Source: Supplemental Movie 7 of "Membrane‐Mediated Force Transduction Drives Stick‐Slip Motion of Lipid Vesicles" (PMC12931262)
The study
The authors enclose a single ferromagnetic particle (nominal radius 4 µm) in a giant lipid vesicle made by microfluidics and turn it with an external rotating magnetic field (10 mT, 1 to 10 Hz). They ask how forces generated inside are passed on through a fluid lipid membrane. This is a synthetic system with no cells.

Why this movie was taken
Small membrane defects serve as tracers of membrane motion while the particle rotates. The paper considers particle positions at the vesicle equator (the plane perpendicular to the rotation axis, which lies parallel to the substrate) and at a vesicle pole (on that axis). The view appears to be bright-field from an inverted microscope; the particle is dark and the vesicle outline bright. A magenta asterisk lies on the particle; a blue asterisk probably marks a tracked defect, but no label confirms this. Lipid composition and rotation frequency are not stated for this movie. The printed clock runs from 0.0 to 249.6 s; there are about 417 distinct frames, roughly 0.6 s apart. Scale bar 25 µm.

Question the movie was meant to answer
How, if at all, do points on the membrane move while the particle rotates, and does this depend on where the particle is?

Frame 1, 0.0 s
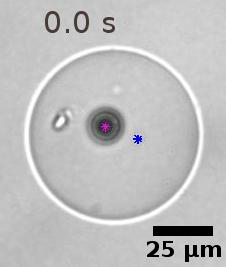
This is a minimal mechanical system: a closed lipid bilayer around an aqueous lumen, with one ferromagnetic particle as its internal motor. The rotating field exerts a torque on the particle's magnetic moment. The spinning particle should then shear the lumen fluid and, if close enough, the inner leaflet. A fluid bilayer resists stretching but lets lipids flow in its plane, so local drag could drive whole-membrane rotation, recirculating vortices or only weak local motion. Defects carried by the membrane can distinguish these.

The vesicle is about 74 µm across, and its smooth, circular outline suggests a membrane without visible deformation. The particle projects about 5 µm from the vesicle centre and looks blurred and wider than its nominal 8 µm while the rim is sharp, so it probably lies outside the midplane, most likely settled on the bottom membrane. With the rotation axis parallel to the substrate, that would place it near the equator, since poles would project to the rim.

A bright, elongated body and a fainter spot are candidate tracers, perhaps lipid or residual oil from production, though either could be in the lumen. No distinct defect is visible beneath the second marker. One frame cannot show whether the particle is already spinning or the membrane moving.

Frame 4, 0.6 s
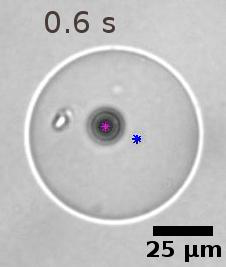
The membrane shows no clear motion over this 0.6 s. The elongated body and the fainter spot keep nearly the same places relative to the particle, and the body keeps its orientation. The outline stays circular, so any internal drag is not visibly deforming the vesicle.

If the particle is already spinning at 1 to 10 Hz, its surface moves at roughly 25 to 250 µm/s. A membrane carried along at even a tenth of that speed would have shifted these objects by more than a micrometre, provided they sit in it. So either rotation has not begun, or little of the particle's motion reaches the membrane where they lie, probably because fluid slips between particle and bilayer and drag dissipates the rest. The round particle does not reveal its own spin.

The second marker moves about 0.5 µm toward the particle, but with no defect visible beneath it, this could be tracking error. Longer displacement is needed to tell slow flow from rest.

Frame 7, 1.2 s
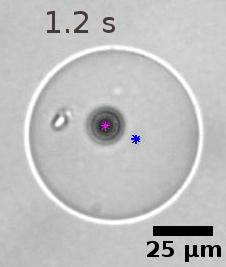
The membrane may now be flowing slowly, though these steps are still close to the measurement limit. The fainter spot shifts about 0.5 µm toward the particle's level, and the elongated body creeps perhaps 0.3 µm away from the particle. The particle and rim hold still, so drift of the whole vesicle does not explain this.

The second marker takes another 0.4 µm step toward the particle, in the same direction as before, which makes tracking error alone less likely as the explanation.

If these objects ride in the membrane, their differing directions fit poorly with one rigid rotation. Inflow on one side of the particle and outflow on the other would instead suit local drag with recirculation in a nearly incompressible bilayer. At under 1 µm/s, they would be far slower than the expected particle surface, implying weak coupling where they lie. Brownian motion of micrometre-sized objects could produce similar steps, so only continued drift would establish flow.

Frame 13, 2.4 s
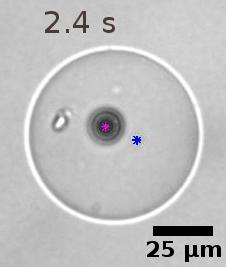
The membrane shows no sustained flow over this interval. The candidate tracers mostly reverse their earlier shifts: the fainter spot moves back about 0.5 µm away from the particle's level, the elongated body returns about 0.3 µm toward the particle, and the second marker steps about 0.5 µm away from it. This weakens my earlier reading of inflow and outflow, because steady circulation should have kept each object moving the same way.

Thermal motion is a sufficient explanation. A micrometre-sized object in water typically diffuses roughly half a micrometre in a second, and an inclusion in the bilayer somewhat less; tracking error adds to this. Directed membrane motion, if present at these sites, is probably no more than a few tenths of a micrometre per second and still hidden beneath these fluctuations.

The particle stays almost in place and the vesicle stays round, so the particle is not visibly rolling along the membrane. Whether it is spinning in place with slip, or not yet spinning, remains open.

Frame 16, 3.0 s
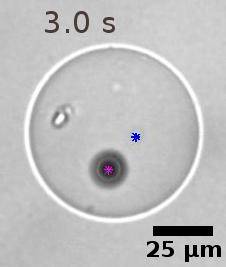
The particle has broken from rest and travelled about 18 µm toward one side of the vesicle in 0.6 s, an average near 30 µm/s. That is far beyond diffusion, and is probably the onset of field-driven rolling, which at this average speed would need only about 1.2 Hz without slip, or faster spin with slip. If so, the earlier stillness more likely meant rotation had not begun than that coupling was weak. Now about 15 µm off-centre, the particle's changed ring pattern fits a climb of a few micrometres up the curved bottom membrane.

The membrane shows little response where the candidate tracers sit. They and the second marker shift just over 1 µm opposite to the particle, but the rim shifts almost as much, leaving at most about 0.4 µm of relative motion. This common shift could be recoil against the particle's traction, or stage movement. A faint dark body near the rim ahead of the particle moves about 3 µm relative to the vesicle, perhaps carried by local flow in the lumen or membrane.

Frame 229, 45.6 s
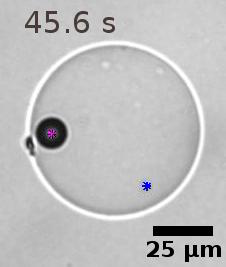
The particle has rolled about a dozen full circles round the vesicle, first near the equator and then spiralling toward one pole, and the membrane has flowed throughout. Each circle takes about 3.7 s while its radius shrinks from about 28 to 13 µm, so speed falls from near 50 to about 20 µm/s, as expected for rolling at fixed spin (about 2 Hz for a 4 µm radius without slip).

Equatorial rolling already moves the bilayer far away. In the first 6 s the second marker crossed about 30 µm, opposite to the particle's travel on what is probably the lower face. Later both it and the elongated body, which now straddles the outline and carries its own marker, crept along the outline past opposite poles in the same direction. No rigid turn does that; a pair of vortices with return flow over both poles could. In alga-bearing vesicles, incompressible membrane likewise returns in vortices (PMC13333194). The second marker advanced mainly while the particle crossed the opposite, probably upper, face, linking flow to local drag.

Near the pole the body is swept about 20 µm poleward in 0.6 s as the particle passes, while far defects move 4 to 5 µm in 3 s. The vesicle stays round, so the bilayer yields by in-plane flow.

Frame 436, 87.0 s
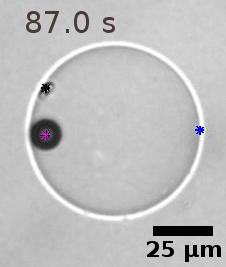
The particle has finished spiralling and settled at the pole, and the membrane now swirls around it. Its sideways swing shrank from about 10 µm to under 2 µm, and it seems to touch the outline. It is probably spinning in place, twisting the nearby bilayer through direct contact or a thin water film.

The elongated body orbits the axis at a radius of about 24 µm, once in nearly 6 s (about 1.1 rad/s), near 30 µm/s when passing the particle. Its nearly constant distance along the axis fits an orbit on the membrane. A mid-vesicle spot drifts only about 4 µm/s the opposite way, probably on the opposite face, or about 0.1 rad/s if membrane-bound.

The second marker follows the outline across the far pole itself at about 2 µm/s. A point there should hardly move if the membrane turned only about the field axis, so the far half must turn about an axis tilted by some 20 to 30 degrees toward the viewing direction, at about 0.1 rad/s. Its motion is now smooth, without the earlier step at each particle pass. Angular speeds differ about tenfold, so the membrane does not turn rigidly. Bands of lipid probably slide past one another without changing area, consistent with the unchanged round outline.

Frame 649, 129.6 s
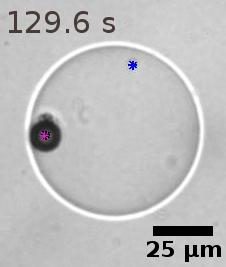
The swirl around the pole is sustained, with the particle within a micrometre of its site, probably spinning in place and dragging the adjacent bilayer. The nearby defect keeps nearly the same axial position and swings about 24 µm from the axis, the membrane's expected radius there. Its focus differs between outward and return passes, supporting an orbit across both faces. It completes a turn in about 6 s, near 1 rad/s and essentially as fast as 40 s ago, so drive and coupling appear steady.

If membrane-bound, fainter spots farther from the particle but still in its hemisphere turn at roughly 0.2 to 0.3 rad/s, in opposite directions as expected on opposite faces. Just beyond the equator, the second marker now crosses a face at about 0.1 rad/s, and a dark spot nearer the far pole turns at a similar rate. In-plane shear therefore seems concentrated near the driven pole, while the far half turns almost as one body, probably because lipid and water viscosity dissipate the stronger swirl nearby. Since the last note the second marker has swung from the far pole to near the equator, as the tilted far-half turning predicts.

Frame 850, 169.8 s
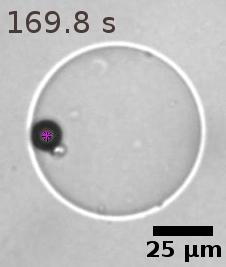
The particle still drives a swirl from its pole, holding its site to within about 1.5 µm. The nearby defect, probably the same one, now orbits about 26 µm from the axis instead of 24, having moved some 2 to 3 µm axially toward the equator. It turns more slowly, once in about 8 s or near 0.8 rad/s, as expected if drag weakens with distance from the particle. Weaker drive is less likely, because the second marker, in the far half, has kept circling at about 0.1 rad/s. If membrane-bound, a faint spot farther out turns at about 0.3 rad/s and one beyond the equator at 0.1, so the bilayer is still shearing in its plane.

The far half's tilted turning shows again. Over the last 3 s, one rim defect moved about 5 µm toward the far pole while another, on the opposite rim, moved similarly toward the equator. A slow turn about the viewing axis, near 0.05 rad/s, explains both and is what a tilt of 25 to 30 degrees predicts. Perhaps the particle sits slightly off the pole, so its traction also pushes the membrane sideways.

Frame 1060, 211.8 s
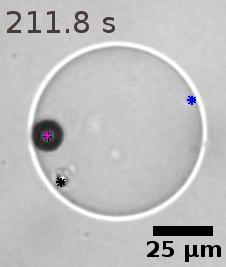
The swirl continues about 40 s later: the particle stays within about 0.5 µm of its polar site, probably spinning there, while the bilayer keeps shearing. The nearby defect, probably the same one, now orbits about 28 to 29 µm from the axis, crossing the outline between faces, and takes over 10 s per turn, near 0.6 rad/s instead of 0.8. It has slipped roughly another 2 µm axially toward the equator, so greater distance from the particle remains the simplest reason for its slowing, especially as the far half has not slowed. Two spots near the equator travel about 14 µm in 3 s in opposite directions, as expected on opposite faces. If membrane-bound, both turn near 0.14 rad/s, so angular speed still falls several-fold away from the driven pole.

Beyond the equator, the second marker follows the outline toward the far pole at about 0.09 rad/s, retracing the path it took on its earlier turns. This repeated loop supports slow turning of the far half about a tilted axis. One equatorial spot lacks the expected axial shift, so the tilt probably does not extend unchanged across the equator.

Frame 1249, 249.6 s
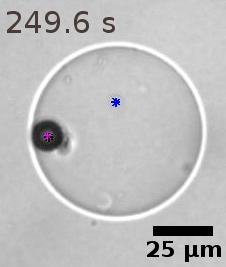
The particle, still within about 0.5 µm of its polar site, continues to drive a swirl that fades across the bilayer. The nearby defect, probably the same one, lingers at the outline as it turns between faces, then sweeps past the particle at up to about 19 µm/s. Over whole turns it still takes about 10 to 11 s, near 0.6 rad/s, with an orbit still about 28 µm in radius, so both orbit and rate have held since 211.8 s. Drive and coupling therefore look steady.

If membrane-bound, a smaller defect trailing it, a few micrometres farther from the pole, turns at about 0.3 rad/s, the second marker near the equator at 0.14, and spots beyond it at about 0.1 to 0.15. Neighbouring lipid bands therefore probably still slide past one another, most strongly near the pole.

Spots on opposite sides of the axis also shift about 2 to 3 µm toward opposite poles. This again supports slow turning about a tilted axis, perhaps because the particle pushes slightly off-axis. The second marker now crosses close to the equator, some 8 µm nearer the driven pole than on its corresponding crossing at about 53 s, so it too has drifted toward the equator over successive turns.

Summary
A magnetically driven particle acts as a motor inside a closed fluid bilayer. Drag on the inner leaflet, directly or through water, is probably spread by membrane and water viscosity. Until 2.4 s, particle and defects barely moved. From 3.0 s the particle rolled round the vesicle about every 3.7 s, first along a near-equatorial circle of about 28 µm radius at roughly 50 µm/s, then spiralling until it settled at one pole by about 80 s. The nearly constant period despite the shrinking circle fits rolling at fixed spin. Its centre lay 28 to 29 µm from the vesicle centre at its farthest on each circle and later at the pole, as expected if it stayed against the membrane. From 87.0 to 249.6 s it held the pole, probably spinning in place, while defects kept orbiting. The nearest turned at about 1.1, later 0.6 rad/s, those beyond the equator at about 0.1. The outline stayed round, so the bilayer yields by in-plane shear.

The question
Membrane points move, and how they move depends on where the particle is. While it circled near the equator (about 3 to 30 s), tracers across the vesicle moved. One crossed about 30 µm in 6 s. Defects then crept along the outline past both poles in the same direction, and the far one advanced in a step once per particle circle. No rigid turn does this; paired vortices driven by local drag could. In alga-bearing vesicles, membrane pushed at two points likewise returns in vortices (PMC13333194). With the particle at the pole, steps vanish and points orbit smoothly, fastest near the particle, while the far half turns about an axis tilted some 25 to 30 degrees. Tenfold differences in angular speed rule out rigid rotation if the tracers are membrane-bound. This is one vesicle, drive frequency is not stated and which face is lower is inferred.

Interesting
1. The particle spirals to the pole and stays there, though the membrane is vertical there and gravity should pull the particle down. Hydrodynamic trapping, adhesion or a field gradient could hold it. The retention is clear, the cause unknown. Switching off the field, reversing rotation or mapping the gradient would separate these.

2. The large defect's orbit widened from about 24 to 28 µm between 129.6 and 211.8 s while its rate nearly halved, yet the far tracer kept circling in 61 to 68 s. Distance from the particle therefore explains the slowing better than weaker drive. The far tracer also slipped toward the equator, by about 8 µm. A weak flow along the axis or slow change of tilt could carry both. Many fluorescent membrane tracers imaged in 3D would show whether lipids drift too.

3. At 249.6 s, a smaller defect a few micrometres farther from the pole turned at about half the large one's rate. This may mean steep lipid shear, or lumen flow pushing a protruding body. I am unsure which. Comparing flat lipid tracers with lumen beads, and varying membrane viscosity, would test it.

